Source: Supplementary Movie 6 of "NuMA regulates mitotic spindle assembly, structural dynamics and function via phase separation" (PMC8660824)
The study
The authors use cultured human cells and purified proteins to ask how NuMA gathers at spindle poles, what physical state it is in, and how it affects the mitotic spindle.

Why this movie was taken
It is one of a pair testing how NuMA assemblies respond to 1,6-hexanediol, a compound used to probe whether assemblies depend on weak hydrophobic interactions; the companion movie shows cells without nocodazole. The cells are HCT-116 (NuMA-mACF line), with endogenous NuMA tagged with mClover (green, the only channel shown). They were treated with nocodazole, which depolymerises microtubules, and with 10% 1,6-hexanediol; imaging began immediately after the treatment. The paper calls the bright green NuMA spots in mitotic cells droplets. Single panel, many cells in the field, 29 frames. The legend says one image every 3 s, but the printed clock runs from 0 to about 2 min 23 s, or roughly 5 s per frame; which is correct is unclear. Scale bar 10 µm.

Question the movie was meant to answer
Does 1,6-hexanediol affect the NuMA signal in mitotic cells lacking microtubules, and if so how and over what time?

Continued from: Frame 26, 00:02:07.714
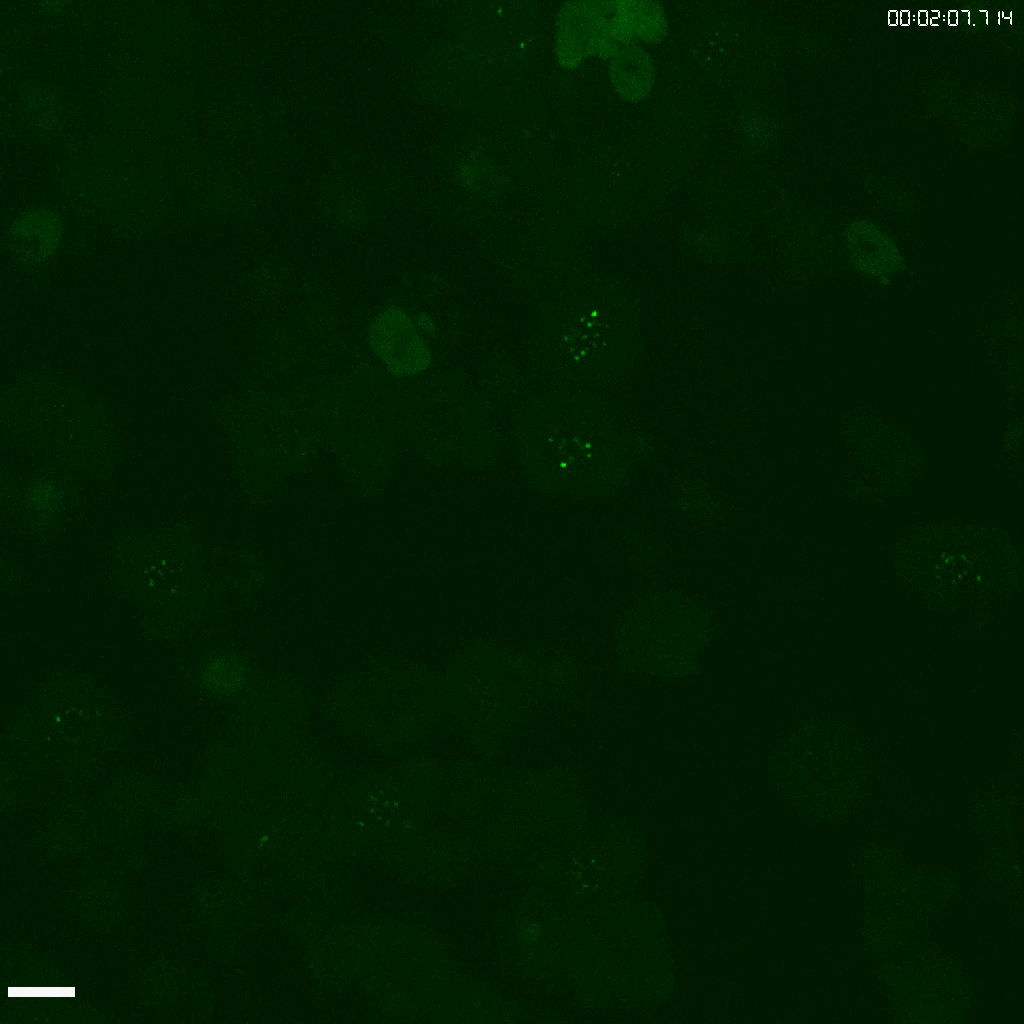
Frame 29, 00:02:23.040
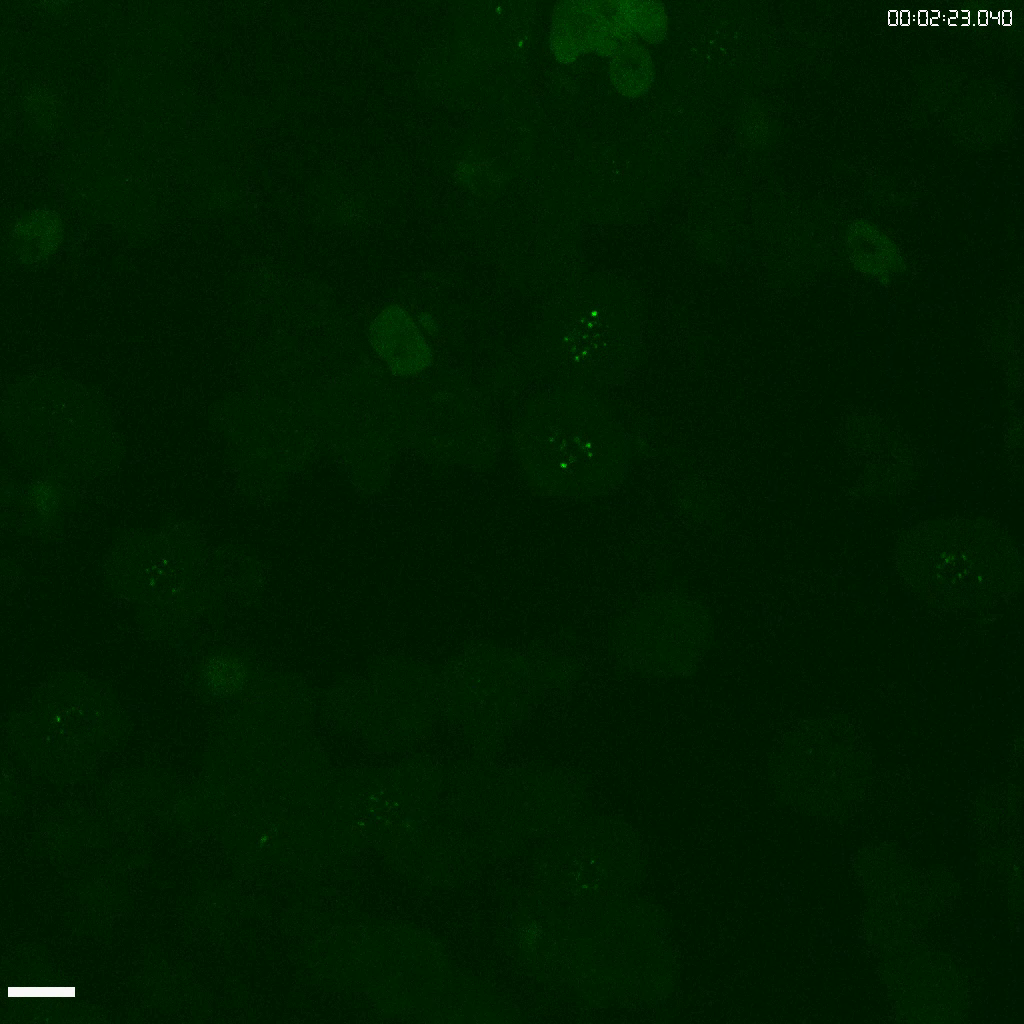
The NuMA foci did not change in number or arrangement in any obvious way over these last 15 s, so the response to hexanediol has ended in a nearly stable remainder. The two cells with the largest bodies have now kept the same foci for about 95 s, shifting relative to one another by less than about 1 µm and without fusing, and the smaller clusters near the right edge and on the left also persist. Foci, interphase nuclei and mitotic cytoplasm all dim slightly together, as bleaching or general protein loss would give. Since 66 s these losses have added up to roughly a third in both nuclei and large surviving foci.

Across the movie, most mitotic cells lost much of their focal NuMA within the first minute, while the cytoplasmic signal rose during the first 20 s and then fell. Weak hydrophobic contacts therefore probably hold much of the NuMA together even without a spindle. The survivors probably rely on tighter or different bonds, perhaps in older, denser or tethered assemblies. Early focal drift and later signal loss leave the dissolved fraction uncertain. This movie has no untreated control, although in the authors' nocodazole movie without hexanediol the foci last for many minutes. Hexanediol's effects on membranes and enzymes mean dissolution alone does not prove a liquid state.

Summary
During mitosis, NuMA normally helps focus microtubule minus ends into spindle poles. In these nocodazole-treated cells it instead begins in many separate foci, from specks to bodies over 1 µm, so an intact spindle is not needed to keep it concentrated. In hexanediol, focal signal is down by about a third at 15 s, more than half at 20 s and over four fifths at 31 s. Small foci go first, and small or medium peripheral ones sooner than equally bright central ones; by 66 s most mitotic cells hold few or none. Cytoplasmic NuMA rises by roughly a fifth over the first 20 s, then falls steadily. The two cells with the largest bodies keep foci throughout, but even these lose about 70–80% of their focal signal by 46 s. From about 66 s, the large surviving foci fade by about a third, as interphase nuclei do, so bleaching or general protein loss may explain most of the late decline. Survivors show no clear fusion or recovery. Mitotic cells become lobed from about 31 s, and several smooth out again by 1:47. The plane shifts until about 45–50 s, exaggerating some losses, and then stays nearly steady. Times follow the printed clock; at 3 s per frame they would be about 40% shorter.

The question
The movie answers partly. Mitotic NuMA foci shrink and disappear soon after hexanediol is added, mainly within the first minute, and a minority persists to the end. Comparing 0, 31 and 66 s shows the loss; 66 s, 1:47 and 2:23 show the slowing and the remainder. Weak hydrophobic contacts therefore probably support much of the focal NuMA without an organised spindle. Bright bodies shrinking beside vanished specks in the same cells, and the early cytoplasmic rise, argue against focus alone. In the authors' nocodazole movie without hexanediol, foci last for many minutes; in the companion hexanediol movie, spindle-pole NuMA also collapses, mostly between about 41 and 64 s, leaving small remnants. However, focal drift, later signal loss and no untreated control in this movie leave the dissolved fraction uncertain. Hexanediol sensitivity does not by itself prove a liquid state, and at 5–10% it also nearly abolishes kinase and phosphatase activity in vitro (PMC7948595).

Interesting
1. Foci differ in resistance between cells and within them. Survivors could be older, denser or bound to a partner such as dynein or short surviving microtubules. Kinase loss could also matter, since NuMA turns solid-like at anaphase poles without Aurora A activity (PMC12669695). Confidence in the difference is moderate to high, in the cause low. Test by varying nocodazole time, co-imaging tubulin and dynein, inhibiting Aurora A and tracking whole cell volumes.

2. Surviving foci hold their relative positions to within about 1 µm for over a minute; in one of the two cells with the largest bodies they surround a NuMA-poor centre. They may be tethered around chromosomes, which hexanediol immobilises in interphase cells (PMC7898662), or the cytoplasm may have stiffened. Without hexanediol, the authors show a pair of foci fusing within 40–80 s. Confidence in the arrangement is moderate, in tethering low. Test with chromosome and centrosome markers, inert tracer particles and photobleaching recovery.

3. Cytoplasmic NuMA rises briefly as foci dissolve, then drops below its starting level while cells are lobed. Released protein may first spread through the cell, then leak out, be diluted or leave the plane; bleaching adds to the later fall. Confidence in the brief rise is moderate, in leakage low. Test with summed volume fluorescence, membrane-impermeant dye and an untreated bleaching control.

